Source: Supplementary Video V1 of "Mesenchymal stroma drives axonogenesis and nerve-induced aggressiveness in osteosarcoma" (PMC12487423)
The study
The authors look at nerve fibres in canine and human osteosarcoma tissue, then culture rat neonatal sensory neurons from dorsal root ganglia with human bone marrow mesenchymal stromal cells (MSC), cancer-associated fibroblasts or osteosarcoma cells, or with their conditioned media, to test how these cells affect one another.

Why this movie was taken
It is the time-lapse co-culture assay of neurons with MSC. It is a single greyscale transmitted-light view with no fluorescent reporter. The paper tells cells apart by shape: neurons are pseudounipolar with neuritic processes, MSC are flat and mesenchymal-like. Red and blue dots are overlaid on some cells; the available text does not explain them, and they may mark individual cells being followed. No clock or scale bar is visible in the two frames seen, and the frame interval is not given in the main text. That the partner cells are MSC is inferred from where the text cites the video.

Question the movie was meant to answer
When neurons and MSC share a dish, how do the two cell types move and position themselves relative to each other over time?

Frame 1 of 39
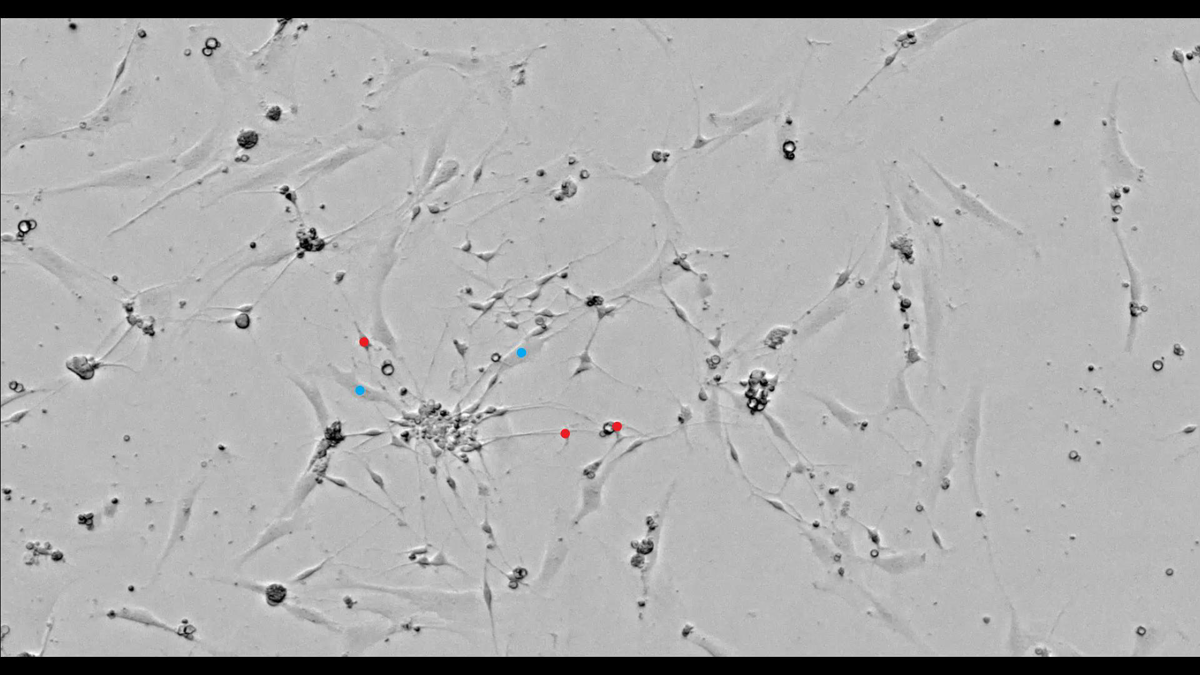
This dish pairs rat sensory neurons from dorsal root ganglia with what are probably human marrow stromal cells (MSC), to test whether each changes where the other goes. A sensory neuron normally keeps its body in the ganglion and explores through its neurites, whose growth cones pull on adhesive surfaces, including other cells, using actin and microtubules. MSC crawl by extending lamellipodia, gripping the substrate through integrins and retracting their rear. Contact, neurite tension or secreted factors could each bring the two together; this assay alone cannot separate them.

The culture is already attached and partly networked. Compact, rounded cell bodies gather in clumps, and the largest clump sends thin processes outward in a radial array, some reaching neighbouring cells. Flat, faint, elongated MSC-like cells spread between the clumps, and several clumps sit on or against them, so contact predates the movie. Small spindle cells around the main clump and along its processes could be neurons, but ganglion cultures often carry Schwann cells, which look similar without markers. One set of overlaid dots lies on flat cells and the other on small cells or processes, so they probably follow MSC and neurons respectively. A single frame cannot show who moves toward whom.

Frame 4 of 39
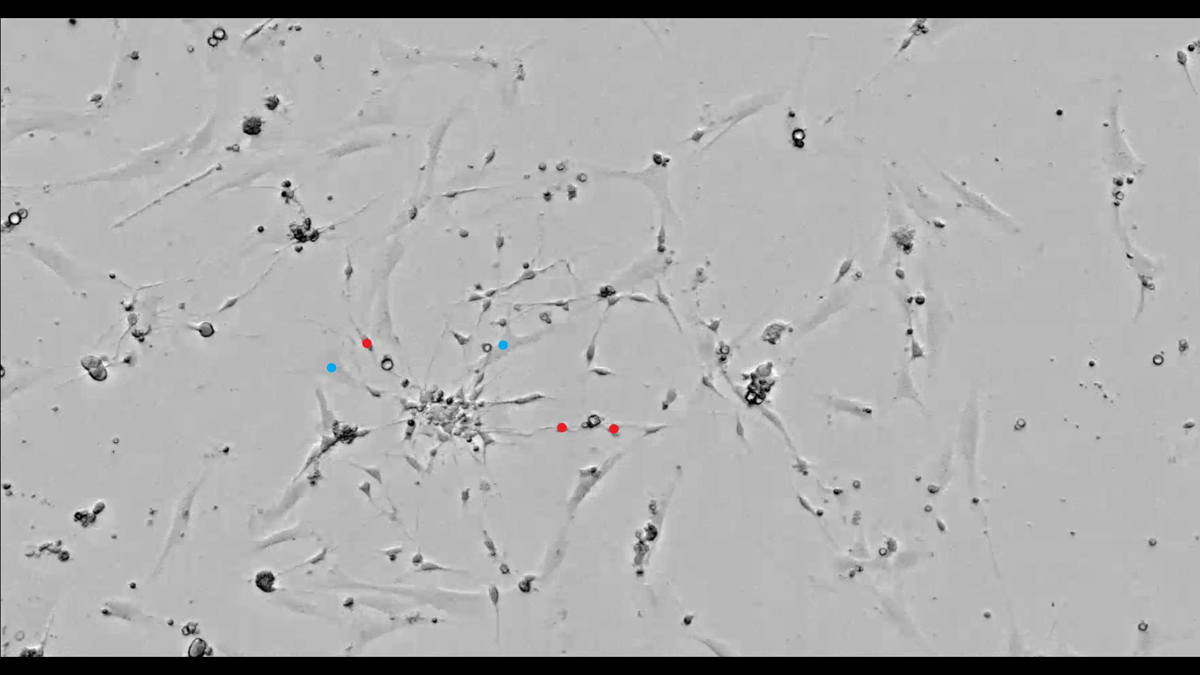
The flat, MSC-like cells are the mobile partner so far, while the marked neuron-like cells hold almost still. One marked flat cell beside the main clump slides outward in two steps with a pause between, its body thinning and spreading while a small spindle cell stays behind near the clump. The other, on the clump's opposite side, shifts a shorter way inward. Two cells moving in opposite senses do not yet suggest a shared attraction. Crawling by front protrusion and rear release would explain this stop-and-go advance, though the adhesion cycle itself is not visible.

The three marked small cells barely move, probably because they are tethered by their processes. Unmarked small cells are livelier: a spindle cell becomes distinct along a process leaving the clump, and the loose group above it rearranges into straighter chains. Such cells could be Schwann cells gliding on neurites or neurons pulled by tension. Some fine neurites seem to vanish, but softer image detail makes true retraction uncertain.

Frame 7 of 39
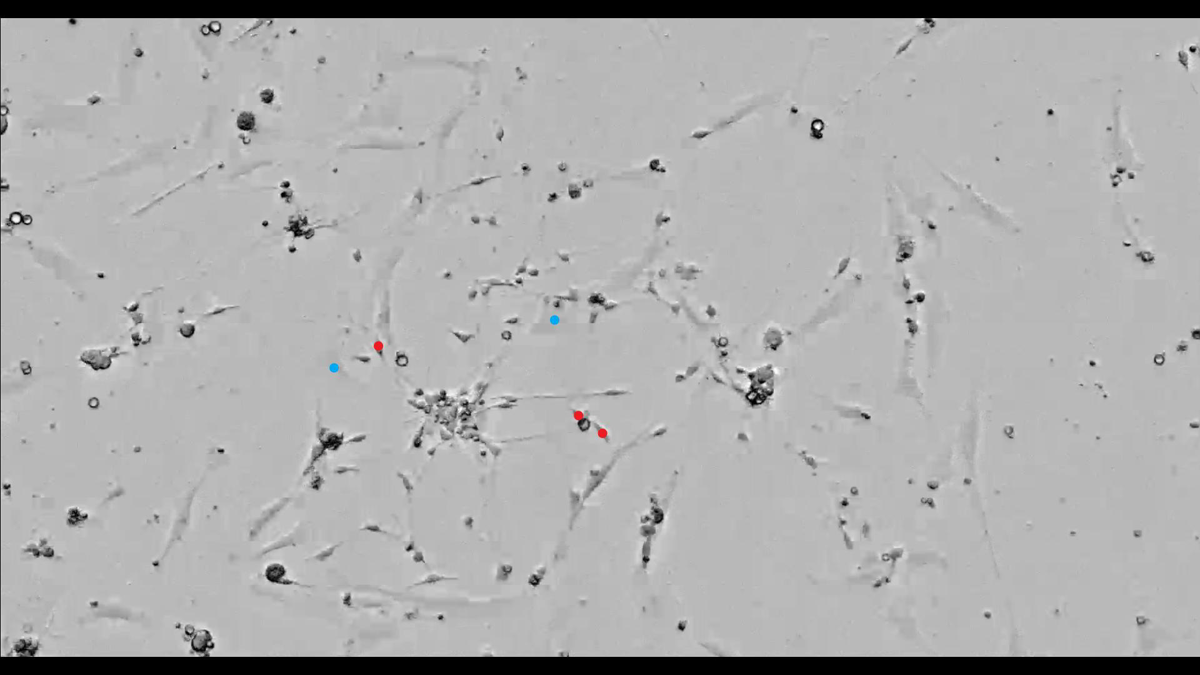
The marked neuron-like cells beyond the main clump are now drawing together. The gap between the pair closes by about two-fifths as it tilts out of line with the clump's process, which no longer visibly reaches them. Closing begins while the link to the spindle cell beyond is still visible, and that link is lost only at the end, so release of an outer anchor probably did not start it. Tension in the neurite joining the two could pull them together, though active gliding would look similar. My earlier view that these cells are held still by their tethers fits less well.

The two marked MSC-like cells swap roles. The one that had edged inward reverses and moves away from the clump, nearing a row of small cells, while the one that had slid outward now barely moves. Leaving one neuron-rich group while approaching another argues against simple repulsion, but does not prove attraction. An unmarked spindle cell shifts away from the clump to settle between the stalled MSC and the third marked neuron. A longer, straighter process now joins the clump to a distant spindle cell, which drifted down from the group above as the process reached it.

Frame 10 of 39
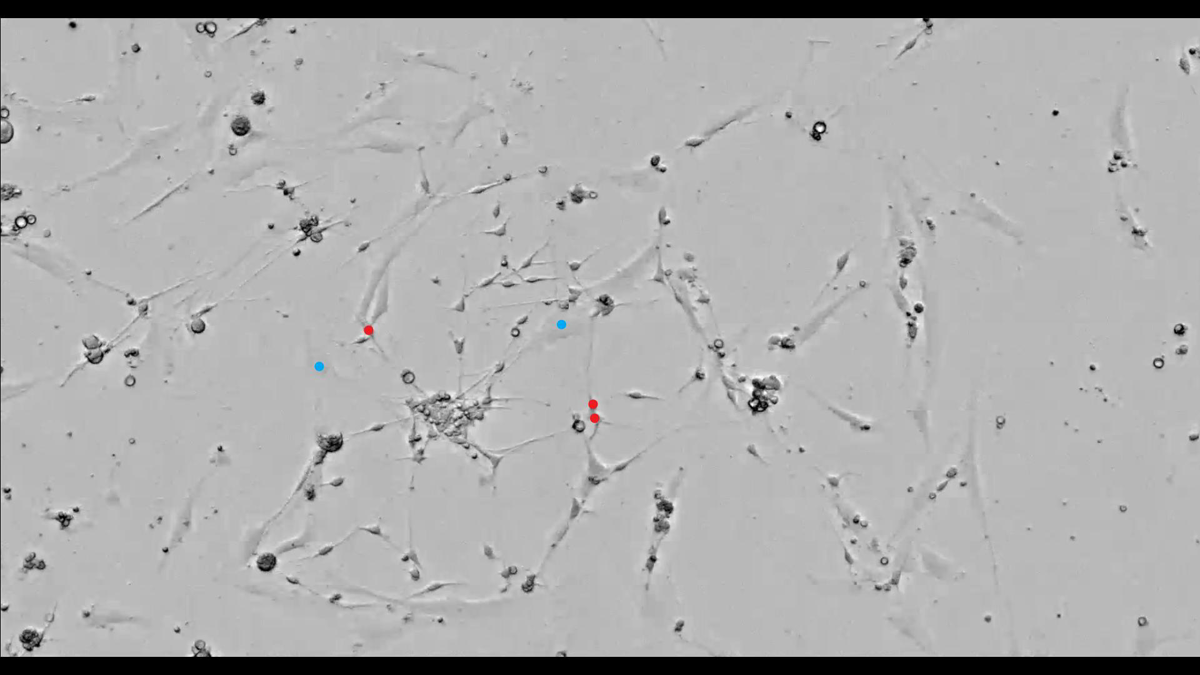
The scattered neurite contacts are becoming a network of straight, apparently taut cords. The marked neuron pair first swings into line, then closes together mostly at the end. It now sits on a cord between a small cell cluster above and a branching, MSC-like cell below, so tension between these two anchors probably reoriented it. At the culture's far edge, neurites extend from small cells and reach a neighbouring clump, while one group of small cells tightens into a rounder mass with a straight link. Sharper image detail exaggerates how many fine neurites are new.

The marked MSC-like cell that had moved toward the row of small cells has largely stopped next to it, as if contact halts it. The other drifts slightly away from the main clump, then stalls. The third marked neuron-like cell glides outward with the tip of a flat cell, suggesting it is carried or crawls on it. The main clump's long process to the spindle cell no longer looks continuous.

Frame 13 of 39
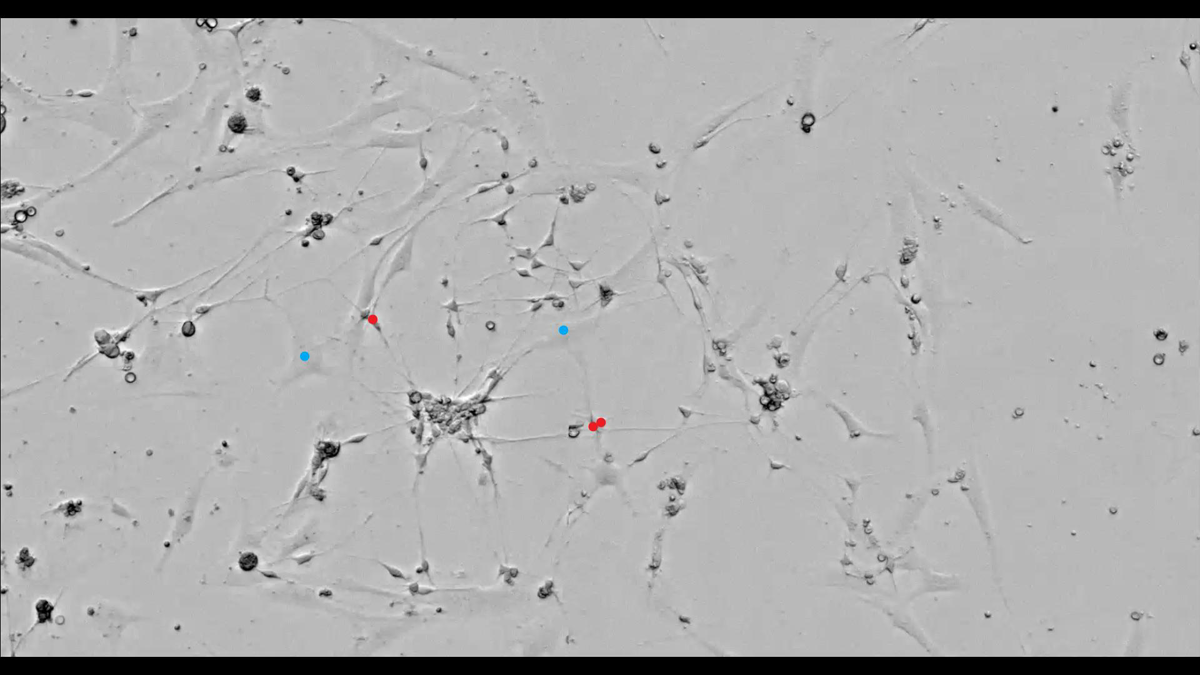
The network now forms cross-links, and the marked neuron pair turns to follow them. A long, taut cord joins the main clump to the neighbouring clump, passing through the pair. As it becomes distinct, the pair swings from the older cord onto the new one while settling toward the branching MSC-like cell below. That supports tension as the reorienting force, though the cells could also be gliding onto new tracks. The main clump also looks more compact, with straighter radial cords.

The marked MSC-like cell left of that clump resumes a slow drift away from it, toward neurites arriving from another small group. A neurite there lengthens, bends and branches: one arm runs to the MSC's drawn-out tip, the other toward the third marked neuron. The two cell types thus seem to meet from both sides, although the last stretch could be an MSC protrusion. The body of the other marked MSC stays beside the row of small cells, but the cell puts out a faint arm that bends down along the older cord to the pair, so it is already reaching the neurons before it moves.

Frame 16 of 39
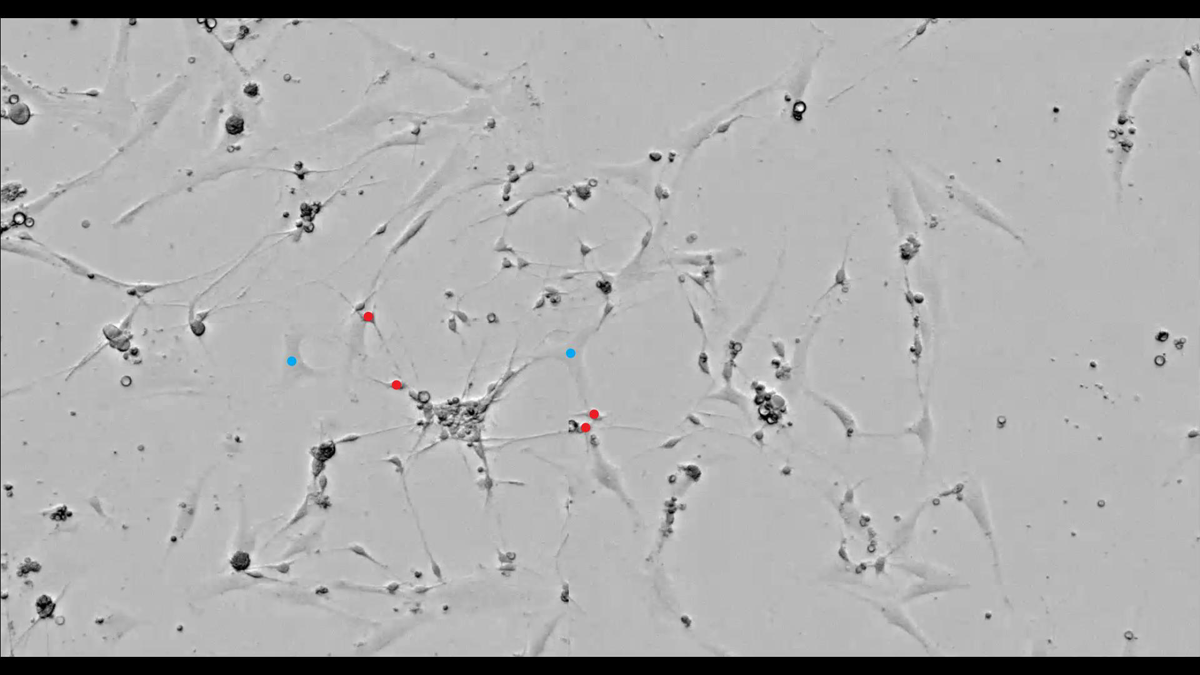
The marked MSC-like cell right of the main clump now crawls toward the marked neuron pair, closing about a third of the distance in a steady advance. Its body moves into the thickening arm that already reached the pair, as expected if a leading protrusion grips and pulls the cell forward. The row of small cells therefore did not hold it.

The branching MSC-like cell below narrows into a spindle pointing at the pair, losing side arms. The pair thus sits between two flat cells and keeps turning the same way until it points roughly along their axis again; if the marks follow the same cells, the two neurons have exchanged ends. Pulls from the two flat cells could turn it, while the long neurite cord persists. Soluble attraction remains possible.

A newly marked neuron-like cell steps out from the main clump toward the third marked neuron. Beyond it, the other marked MSC keeps drifting outward, while the branched neurite once reaching it is no longer clear, weakening the idea of a stable meeting.

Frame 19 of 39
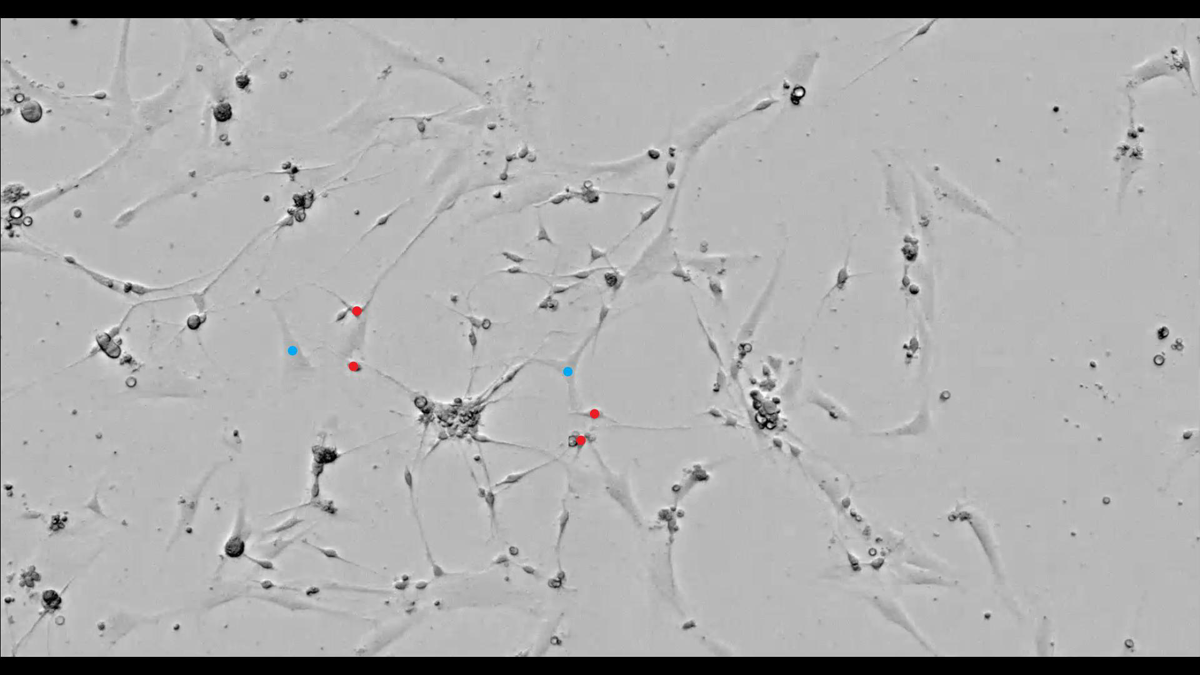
Neurites left of the main clump are bundling. Two processes leaving one cell group, separate until near their origin, come together into a single straight cord with a Y-shaped junction. This looks like zippering, known from other axon cultures, where adhesion between neighbouring axons works against their tension; a flat cell at the junction may help.

Nearby, the newly marked neuron-like cell keeps leaving the main clump and closes nearly half its distance to the left MSC-like cell. The third marked cell drifts the same way more slowly. The MSC holds its place, then shifts slightly toward the neurite network as it draws out a tapering arm. So here the small cell covers most of the distance, possibly by gliding along a process or being pulled by one.

The right MSC continues its steady advance on the marked pair, but the pair has separated: the upper neuron stays near the MSC's arm while the lower shifts toward the spindle-shaped MSC below. Opposing pulls would explain this, and their earlier closeness was not stable adhesion.

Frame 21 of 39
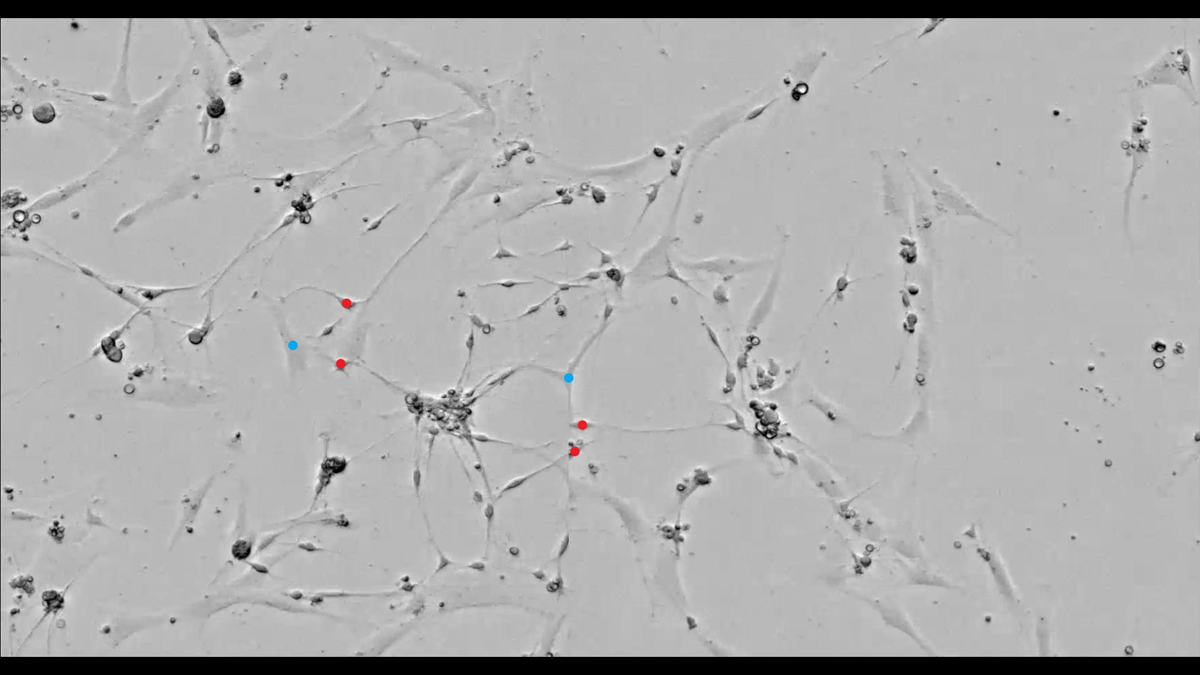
The small cells keep converging on the left MSC-like cell, which itself hardly moves. The newly marked neuron-like cell closes about a sixth of the remaining gap, with a fine process pointing ahead of it. The third marked cell moves as far but less directly, closing about a tenth of its gap, and an arched process from it now meets the MSC's upper tip, while an unmarked spindle cell leaves its side toward the MSC. Contact guidance along these processes could explain this, as could pulling or an MSC-derived attractant.

On the right, the MSC moves slightly toward the marked pair, but the pair moves away just as far, so their gap stays the same. The pair swings under the MSC's arm and draws slightly closer together, consistent with pull along that axis. A cord from the upper neuron now visibly reaches a spindle cell at the edge of the neighbouring clump.

The zippered neurites stay joined. What changes is their fork: the flat cell there loses its side process and draws back to its rounded neighbour, leaving only a thin strand on the cord. So the bundle does not need that flat cell to hold, which favours adhesion between the neurites themselves.

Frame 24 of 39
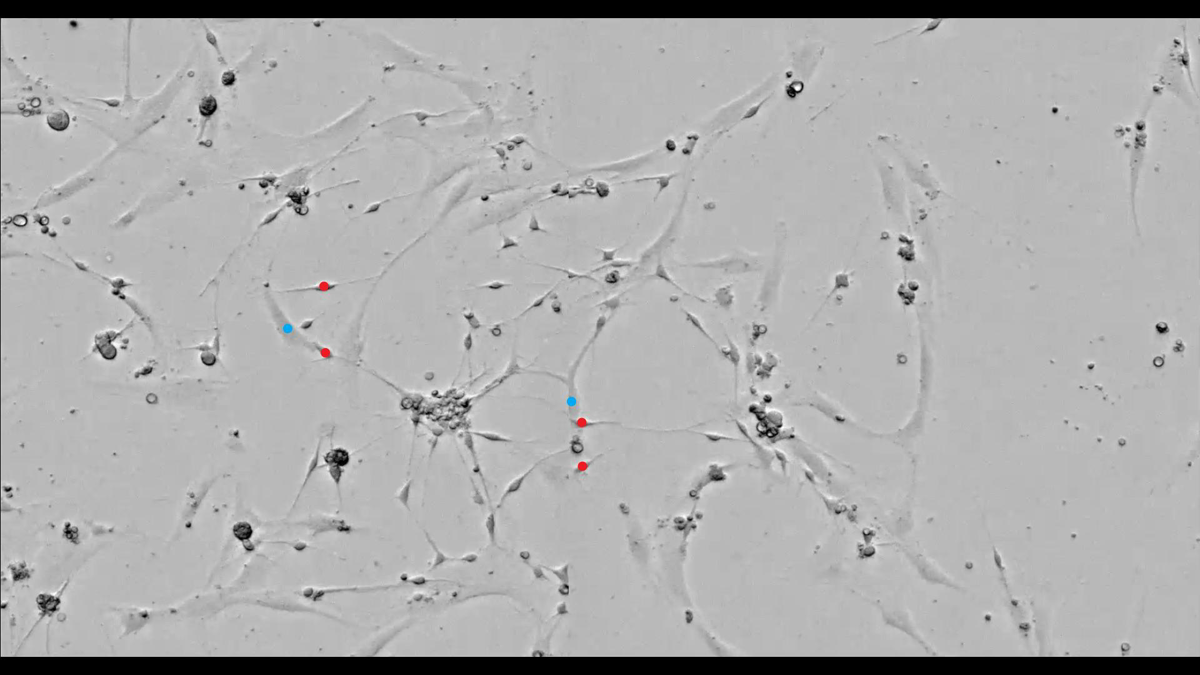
The left MSC-like cell and its small-cell neighbours are now practically in contact. The MSC narrows into a slanting band whose lower end reaches the neuron-like cell that left the main clump, so this last step owes much to MSC reshaping, and both partners contribute. The third marked cell's arched process straightens early, ending beside the MSC's upper tip, while its body shifts toward the MSC and then slows. Tension along an anchored process would explain both.

The right MSC halves its distance to the upper neuron, which holds still, so here the flat cell does the approaching. The lower neuron separates again, away from that MSC. The spindle-shaped MSC below no longer clearly connects to it, weakening my idea that it pulls the pair apart.

Further left, the zippered neurites begin to part: their fork slides back toward their origin and the freed strand pulls straight. That strand then breaks and shortens back to its spindle cell until it is gone. In olfactory axon cultures, rising tension drives unzippering in this way (PMC5478281), so tension probably first overcame adhesion here and then the strand's own hold, although active retraction or degeneration could look alike.

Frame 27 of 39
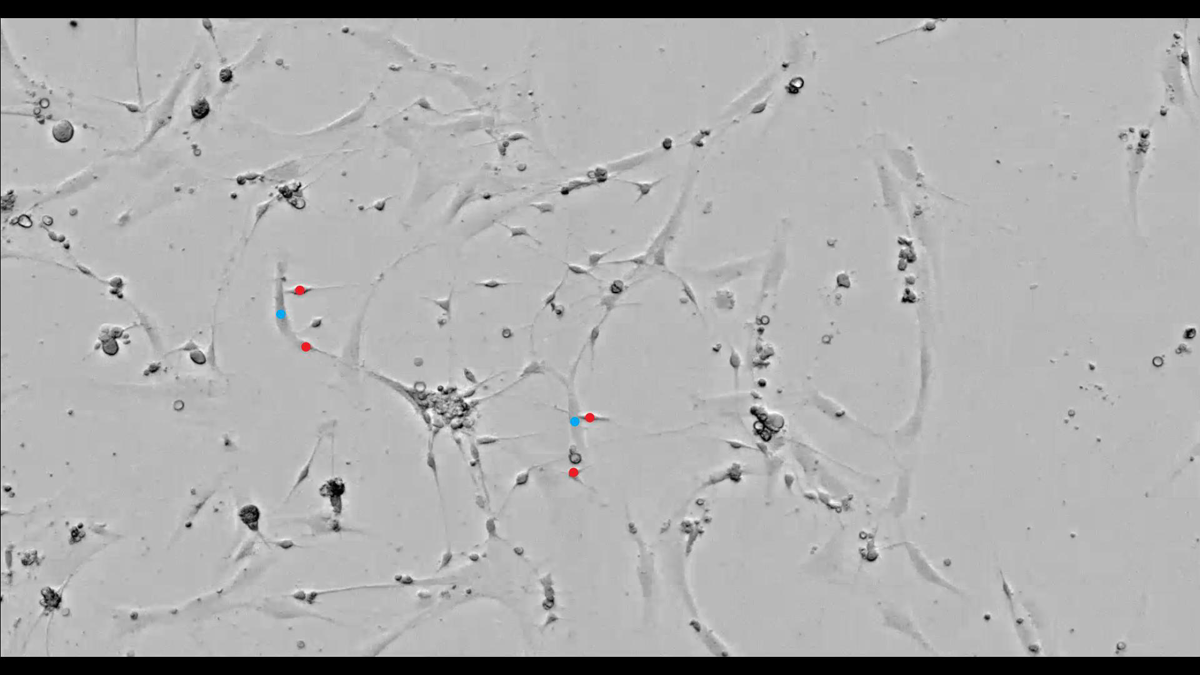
The neurons now dock onto the MSC-like cells on both sides of the main clump. On the left, the third marked neuron travels steadily until its gap to the MSC's marker nearly halves. Its leading process shortens as the body advances, as if the cell slides or hauls itself along a process anchored at the MSC. The other neuron travels with the MSC's lower end while its trailing link to the clump persists. That link's base thickens into a tapered cone, probably neurites and cells bundling under tension. The MSC swings upright and extends past its former upper tip.

On the right, the MSC does the travelling: it advances early, then slows beside the upper neuron, which shifts sideways and then holds. The lower neuron moves back under the MSC's axis, and their gap narrows, so its earlier separation was not lasting avoidance. Both partners thus contribute, differently at each site. Adhesion and traction would suffice; soluble attraction remains untested here.

